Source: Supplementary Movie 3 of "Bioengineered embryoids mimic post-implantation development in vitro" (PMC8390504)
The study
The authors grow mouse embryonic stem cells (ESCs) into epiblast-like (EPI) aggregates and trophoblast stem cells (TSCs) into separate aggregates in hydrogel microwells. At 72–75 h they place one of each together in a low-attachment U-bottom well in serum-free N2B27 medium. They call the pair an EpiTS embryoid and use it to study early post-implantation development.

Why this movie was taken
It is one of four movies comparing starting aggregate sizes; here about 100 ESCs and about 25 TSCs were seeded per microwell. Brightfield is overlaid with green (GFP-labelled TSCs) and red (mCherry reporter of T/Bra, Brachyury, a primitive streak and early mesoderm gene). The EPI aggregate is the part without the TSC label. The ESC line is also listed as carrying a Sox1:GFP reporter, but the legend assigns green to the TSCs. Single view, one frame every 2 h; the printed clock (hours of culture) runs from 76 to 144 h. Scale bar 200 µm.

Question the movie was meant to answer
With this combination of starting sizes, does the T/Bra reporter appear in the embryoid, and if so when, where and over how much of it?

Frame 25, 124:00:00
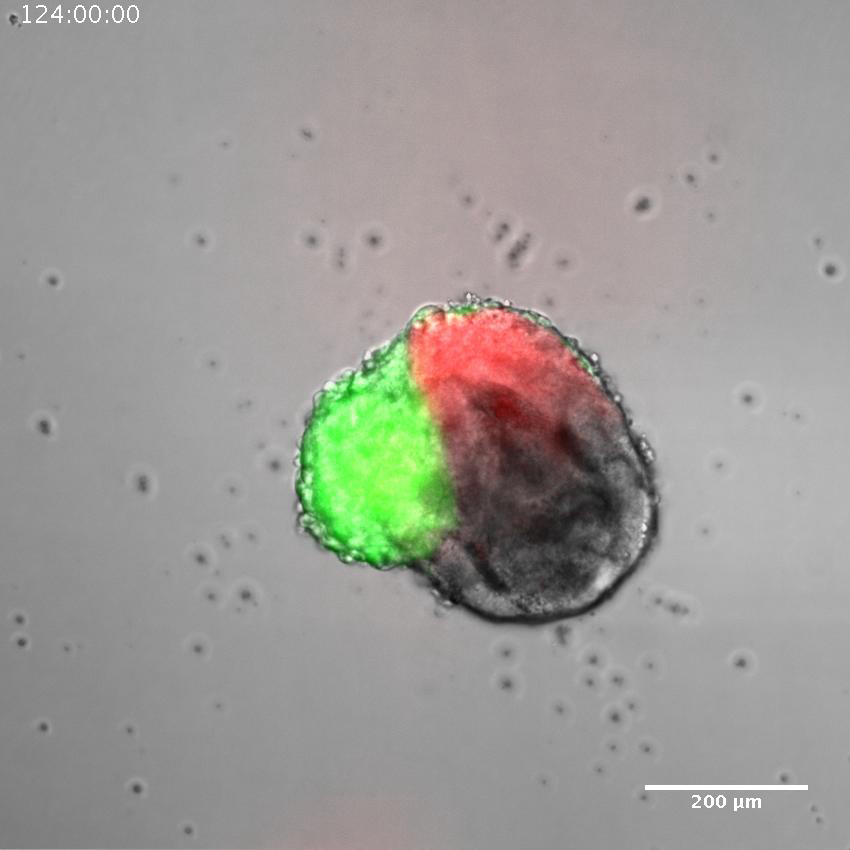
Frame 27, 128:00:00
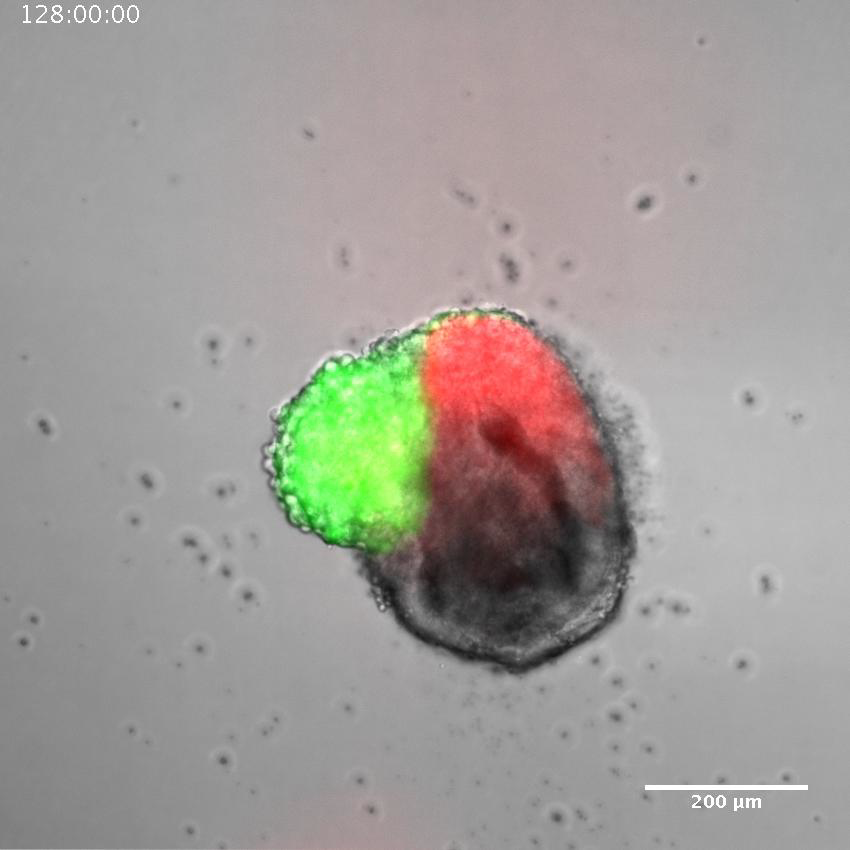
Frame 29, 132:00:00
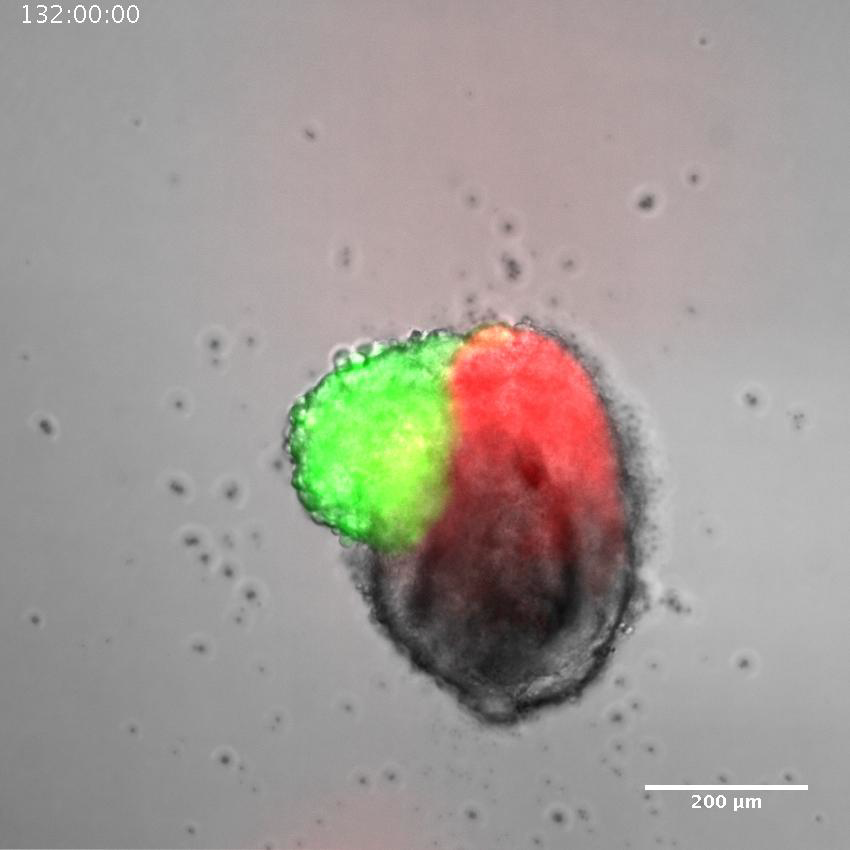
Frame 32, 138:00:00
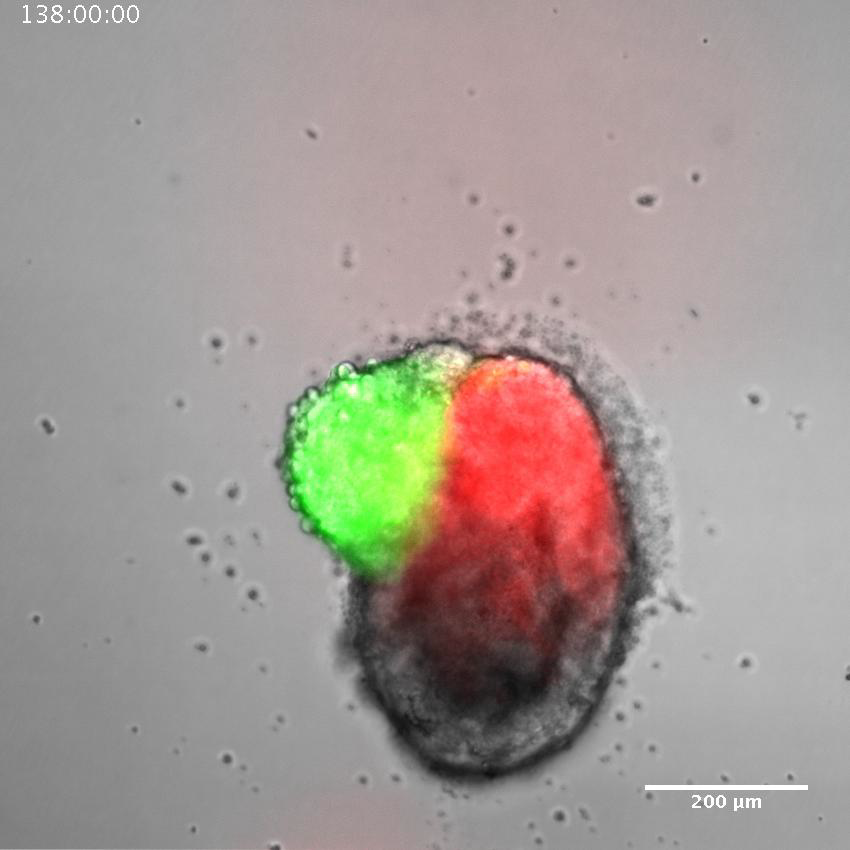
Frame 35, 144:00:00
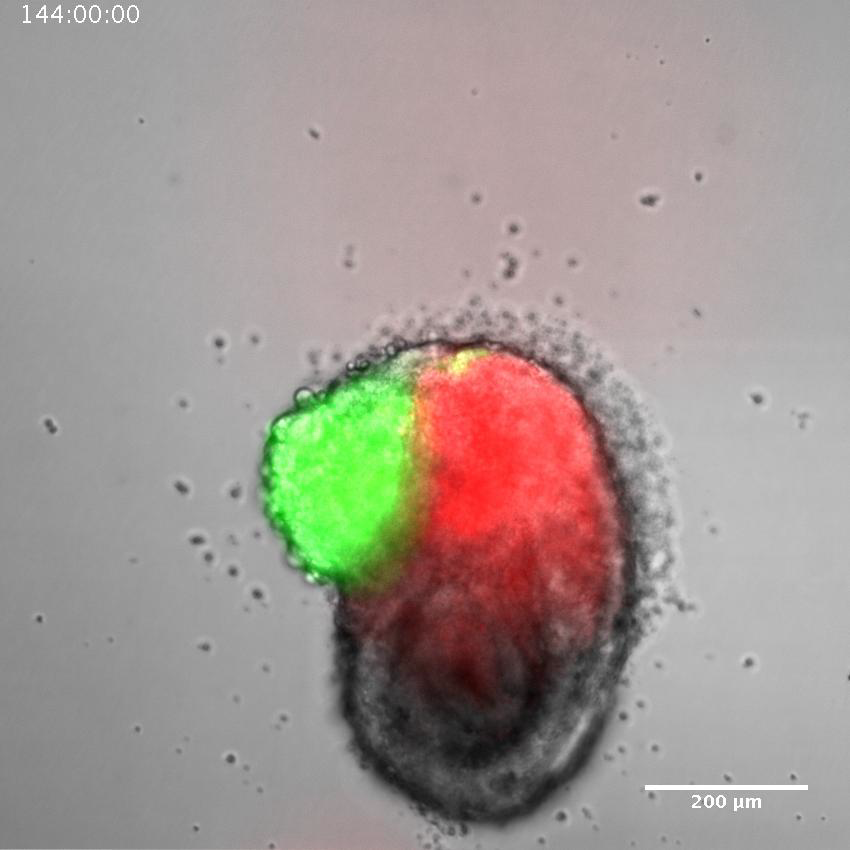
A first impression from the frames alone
Nearly all EPI lengthening occurs beyond the TSC contact, while the contact zone stays fixed in length. Seen: from 124 to 144 h the EPI long axis grows by about 190 µm. The TSC-EPI interface stays at roughly 260-290 µm. The distance from the TSC-free notch to the far pole rises steadily, from about 95-100 µm (124 h) through about 220 µm (132 h) to about 280 µm (144 h). These are rough readings from the contact sheets. The notes report overall lengthening and a stable contact, but not that the added length falls almost entirely in the TSC-free part. Inference: TSC adhesion could clamp the adjoining epithelium. Alternatively, T/Bra-high cells may proliferate less or pile up in depth while the T/Bra-low and T/Bra-intermediate tissue grows, or cells may flow from the contact zone toward the pole. Known: gastruloids elongate at their T/Bra-positive end, so extension in the T/Bra-low half would be a different mode.

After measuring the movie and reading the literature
Growing embryo model slips past its trophoblast cap
In one movie of a lengthening stem-cell embryo model, its joint with the trophoblast clump kept almost the same length, but tissue on the free side level with that joint appeared to slide past it, so the reader's idea that the whole zone beside the clump is held still does not hold up.

Two tests come first because they are missing. Tissue motion was measured in one embryoid only, and no test here addresses cause: no cell tracks, no proliferation map, no TSC removal.

In this embryoid a small trophoblast (TSC) aggregate sits on one flank of a larger epiblast-like (EPI) aggregate, near the end expressing T/Bra. The first reader proposed that from 124 to 144 h the contact zone stays fixed and nearly all new length is added beyond it.

Seen: the outline geometry mostly agrees. The EPI axis grows 408→610 µm, the contact 268→287 µm, and the part from the lower contact end to the T/Bra-low pole 118→274 µm, 77% of the gain. A second segmentation gives 72%, with 17% in the contact. 'Nearly all' becomes about three-quarters.

The geometry has an ordinary explanation. TSC area rises 7% while EPI area nearly doubles. The contact was also nearly constant in 4 of 4 other measured movies, but the gain was confined to the T/Bra-low end in 0 of 4; both ends overhung. One-sided lengthening is a feature of this specimen, not a rule.

The interface is not the tissue beside it. I followed brightfield texture relative to the TSC from 124 to 138 h. On the free side, tissue starting 98-283 µm from the T/Bra pole, level with the contact, moved 72-120 µm distally, in 7 of 7 frame pairs; tissue beyond moved 118-125 µm. A synthetic stretch placed only beyond the notch gave zero in the contact zone, and a nearly static frame pair gave about -3 µm. A clamp across the whole contact zone is therefore not supported.

Evidence against a simple sliding picture: beside the TSC, tissue moved 0-8 µm at mid-contact and only 16-42 µm beyond the notch, so on that flank lengthening does lie beyond the contact. Tracers near the T/Bra pole were incomplete and inconsistent (102 µm at 68, 73 at 98; -12 and -28 on the TSC side). TSC registration scores were 0.33-0.59. An earlier unchecked run gave conflicting signs. Axial tilt cannot be excluded in one plane.

Inferred and untested: local anchoring by the TSC, and a push from growth or rearrangement in the T/Bra domain. The T/Bra front advances 138→295 µm, but new expression could do that.

The source paper already reports EPI growth and elongation with unchanged TSC size (Fig. 4). Figs 2-4 and two supplements were viewed; Figs 1 and 5 were not, and Supplementary Fig. 7 was unavailable. The nearest motion study opened, PMC9033300, shows flows in gastruloids without TSCs. What is left is a modest lead: shear past an attached TSC clump, in one embryoid.

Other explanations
1. TSC adhesion clamps the whole adjoining EPI and only the T/Bra-low half extends (reader's idea). Against: free-side tissue level with the contact moved 72-120 µm, where the synthetic beyond-notch stretch gives 0. 10%. Local anchoring of only the TSC flank: fits 0-8 µm beside mid-contact, but out-of-focus TSC texture could produce the same zero; 40%, untested by cutting or removing TSCs.
2. Uniform growth along the EPI axis with a passive TSC. Partly fits the rise from 73 to 119 µm along the free side; against it, motion is nearly flat from 222 to 345 µm. 25%.
3. Roll or pitch. Clear reorientation at frames 23-25, then axis angle 75→98 degrees with drift. Axial tilt cannot be excluded in one plane. Against: steady near doubling of area; internal dark features travel with the tissue. Main cause 10%.
4. Segmentation or shed-cell halo. Two segmentations agree within about 15 µm per segment. 5%.
5. T/Bra front (138→295 µm) as cell movement: not usable, since new expression can advance it.

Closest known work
PMC8390504 (source, opened, passages): same system; EPI elongates while TSC size is unchanged, which accounts for the fixed contact. Left over: contact length and one-sided sliding.
PMC9033300 (opened, passages; nearest for motion): optical flow in polarising gastruloids, flow toward the future tip and return flow at the periphery. Same: large-scale tissue flow during elongation. Differs: no TSC, two-photon imaging, flow toward the T/Bra-rich tip. Left as new: flow past an attached TSC clump, in one movie.
PMC5702072 (opened, passages): gastruloids elongate at a T/Bra-positive end without extraembryonic tissue; no regional strain in the passages read.
PMC10866519 and PMC13752376: search abstracts only, on gastruloid elongation modes.

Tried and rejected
First segmentation included the shed-cell halo, discarded. Single-point block matching was noisy: mostly distal on the right side, but with reversed values such as -31 and -32 µm at some points, including edge-of-search hits; replaced by forward-backward checked matching with controls. Percentile kymograph only qualitative. One multi-movie run returned no output, redone at lower resolution; movie 5 outlines include halo in later frames, so its EPI sizes are rough. Frame pair 32-33 is nearly static, and 10-11 and 21-22 also change little, so the printed 2 h spacing may not hold there. Missing tests I could not run within the call limit: tissue motion in movies 1, 4, 5 and 7. Not possible from these data: 3D cell tracking, proliferation mapping, TSC removal.

